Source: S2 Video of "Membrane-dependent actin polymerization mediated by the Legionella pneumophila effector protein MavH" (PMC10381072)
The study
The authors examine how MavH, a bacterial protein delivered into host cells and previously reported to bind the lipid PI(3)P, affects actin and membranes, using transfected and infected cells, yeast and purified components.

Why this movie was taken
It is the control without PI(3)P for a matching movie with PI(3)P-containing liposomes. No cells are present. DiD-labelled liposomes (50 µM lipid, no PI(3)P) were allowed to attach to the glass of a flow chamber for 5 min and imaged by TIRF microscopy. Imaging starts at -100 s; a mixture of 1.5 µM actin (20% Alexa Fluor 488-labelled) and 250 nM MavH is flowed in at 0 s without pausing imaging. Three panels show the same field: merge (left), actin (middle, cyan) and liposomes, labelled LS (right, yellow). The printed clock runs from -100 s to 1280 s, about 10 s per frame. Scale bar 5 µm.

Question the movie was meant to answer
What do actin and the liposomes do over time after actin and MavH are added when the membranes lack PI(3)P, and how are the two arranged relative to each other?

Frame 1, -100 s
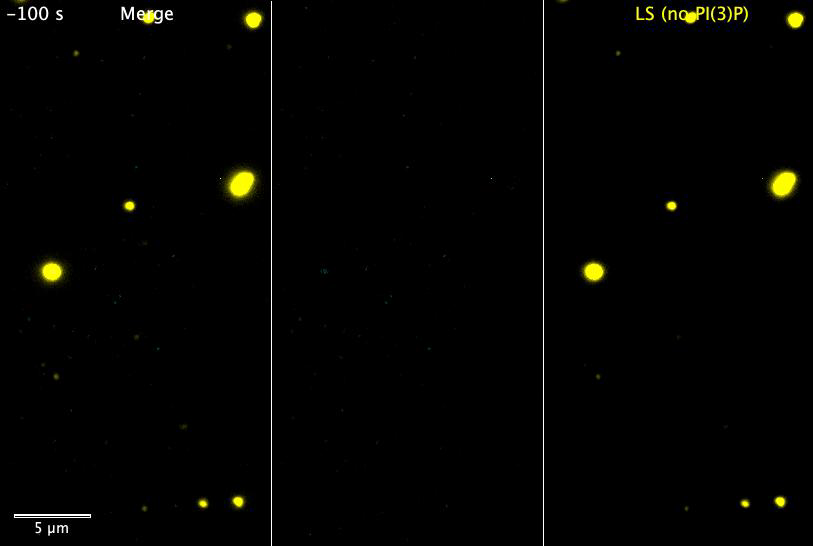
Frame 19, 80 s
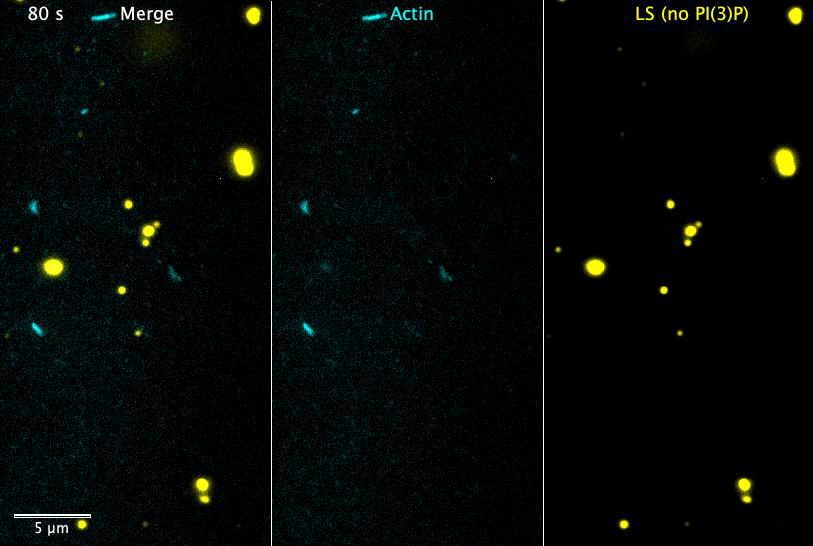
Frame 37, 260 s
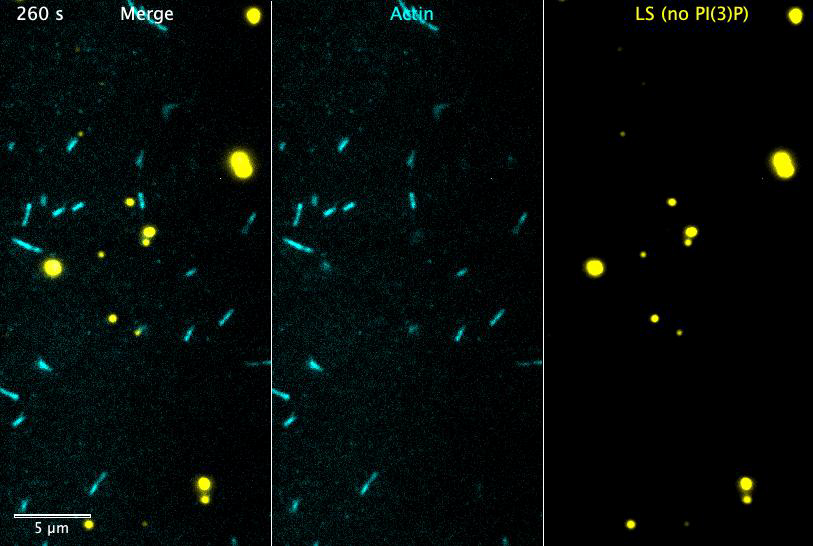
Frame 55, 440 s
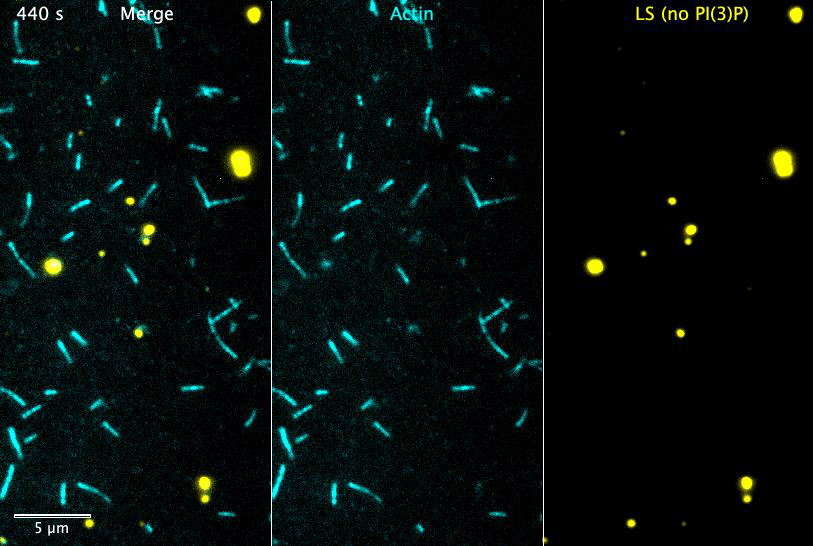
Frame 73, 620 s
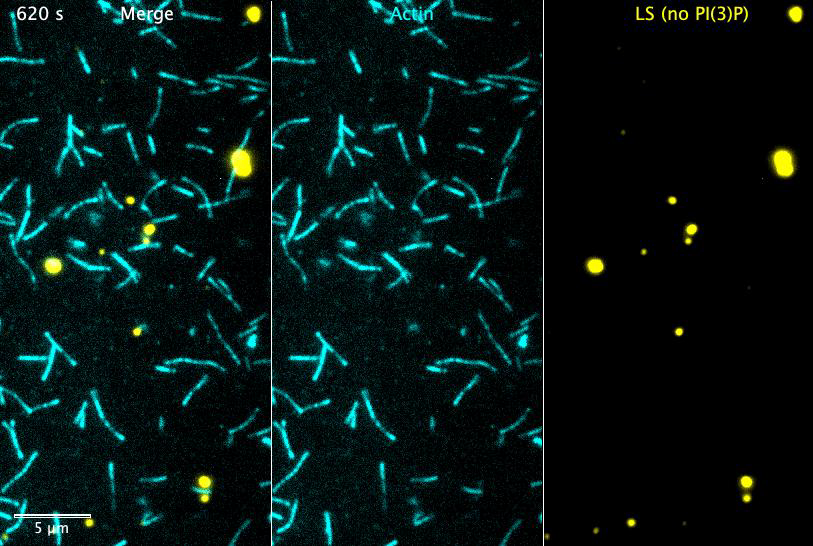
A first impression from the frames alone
The first filaments are too long for the slow growth seen at the surface, suggesting fast early growth then arrest. Seen: rods about 1-1.5 µm long are present 50-80 s after addition. The notes' tracked filaments then lengthen by only about 3 nm/s. Inference: at that rate a 1 µm rod needs over 300 s, so these filaments either grew at least several-fold faster in the first tens of seconds, came in as seeds, or are joined fragments. Established: uncapped barbed ends at 1.5 µM actin grow at tens of nm/s. A two-phase history, with early growth followed by barbed-end block or monomer sequestration by MavH, would fit and would supply many short filaments. Monomer depletion is less attractive because filaments keep arriving for 20 min. Surface tethering and filaments already in the actin stock remain alternatives.

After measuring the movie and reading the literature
First actin rods outrun their later growth
In one movie, three actin rods were already 0.8 to 1.5 micrometres long within about 50 to 90 seconds of mixing, too long for the slow growth measured afterwards, but they slowed rather than stopped, and why they were long at the start remains unresolved.

The tests that would settle this cannot be run on the available files: actin alone from time zero, a seed-free stock, and a count of filaments in solution. What follows is one movie and three early rods.

The observation holds. Actin haze enters at -10 to 0 s. Sharp rods appear about 40-50 s later, three or four per frame. The three that could be followed were 0.8-0.9, 0.8-0.9 and 1.2-1.5 µm long when first clear. Twenty-two later-tracked filaments lengthen at a median of 3.55 nm/s. Two of the three early rods could be fitted; they grow at 4.4-4.5 nm/s and point back to zero length 80-130 s before the clock's zero. Steady growth at the later rate cannot make them. Among growing filaments landing at any time, 8 of 17 show the same mismatch and 9 do not, so it is not general.

Fast growth then arrest is only half right. Arrest is not seen: 2 of 2 fitted rods keep growing, one after a pause of about 70 s. The paper already reports slow growth with long pauses and calls it leaky capping.

I first thought such on-off growth, plus preferential landing of the longest filaments, was enough. A direct test weakened that. Over 60 s, 5 of 16 landed filaments exceed 10 nm/s but none exceeds 15, which fits bursts of 0.1 µm or less. With such bursts at most 1% of filaments would pass 0.8 µm by 60 s and 4% by 90 s, and at most 0.3% would pass 1.2 µm by 90 s. The shorter rods then need hundreds of unseen neighbours, and the 1.5 µm rod is left unexplained. Longer rods did stay at the glass more often (10 of 22 versus 9 of 56 frame pairs), but the trend is not smooth over the whole range.

An early fast phase is therefore still open, but it has little direct support. In the PI(3)P movie, 7 of 7 spots followed from early on begin near 0.4 µm and lengthen slowly, though the membranes make it an imperfect control, and MavH filaments are already short at 2 min in Fig 4C. Side-by-side filaments are also open, since several rods are about twice as bright as their later extensions. Seeds are less favoured because of the delay, not excluded.

Seen: the length mismatch and slowing without arrest. Untested: its cause. Fig 4, Fig 5 and S6 do not address length at landing.

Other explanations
(1) A real early fast phase, then slowing by MavH (about 25%). For: required 10-25 nm/s is below the ~45 nm/s of actin alone (read from Fig 4E), and late bursts look too small to make the rods. Against: no arrest in 2 of 2 fitted early rods; 0 of 7 S1 spots sprint at birth; Fig 4C shows MavH filaments already shorter than actin-alone at 2 min (by eye), so it would be brief or affect few filaments. The fast phase itself was never seen, except possibly the top rod's 1.21 to 1.54 µm in 20 s, two intervals only.
(2) Joined or side-by-side filaments (about 20%). For: several landed rods are about twice as bright as their later extensions (165-190 versus 70-110). Against: height above glass also changes TIRF brightness; other tracks were uniform; no joining event isolated.
(3) Preformed seeds or oligomers (about 15%). For: TIRF Methods mention no clearing step. Against: about 40 s of actin haze before the first rods, then a gradual rise; 158 median brightness for early left-side rods versus 151-164 later, so no labelling difference. Not excluded.
(4) Blur or clock error (about 5%). Blur adds perhaps 0.1-0.2 µm (estimate); a longer unstated handling time before flow would shorten, but hardly close, gaps of 80-130 s.

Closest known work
PMC10381072 (opened; source): slow, paused elongation and leaky capping in the same assay. PMC11117073 (opened, passages) is the nearest independent result: IQGAP1 pauses plus-end growth in single-filament TIRF, mean pause 20.6 s; different protein, milder slowing. PMC9674292 (opened, passages): the cited assay with the same methylcellulose buffer, different effector. Left as new: only that 3 early rods are longer than their later rate allows, cause unknown. PMC10692737 and PMC10216264 were search hits, not opened.

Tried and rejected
Withdrawn: my earlier figure of 10-26 nm/s bursts. It ignored frame gaps in tracks; corrected 30 s maxima for growing filaments are 6-18 nm/s. Withdrawn: simulations with 0.2-0.3 µm bursts as support, since they predict late bursts not seen. Automatic tracks (953 started, 53 of 8 or more frames) include crossings and liposome spots; slopes of 6-12 nm/s and arrivals above 4 µm after frame 63 were not used. Kymographs could not assign the fast end. Brightness as a filament counter was inconclusive. S1 is an imperfect control. No landing-length paper was found.

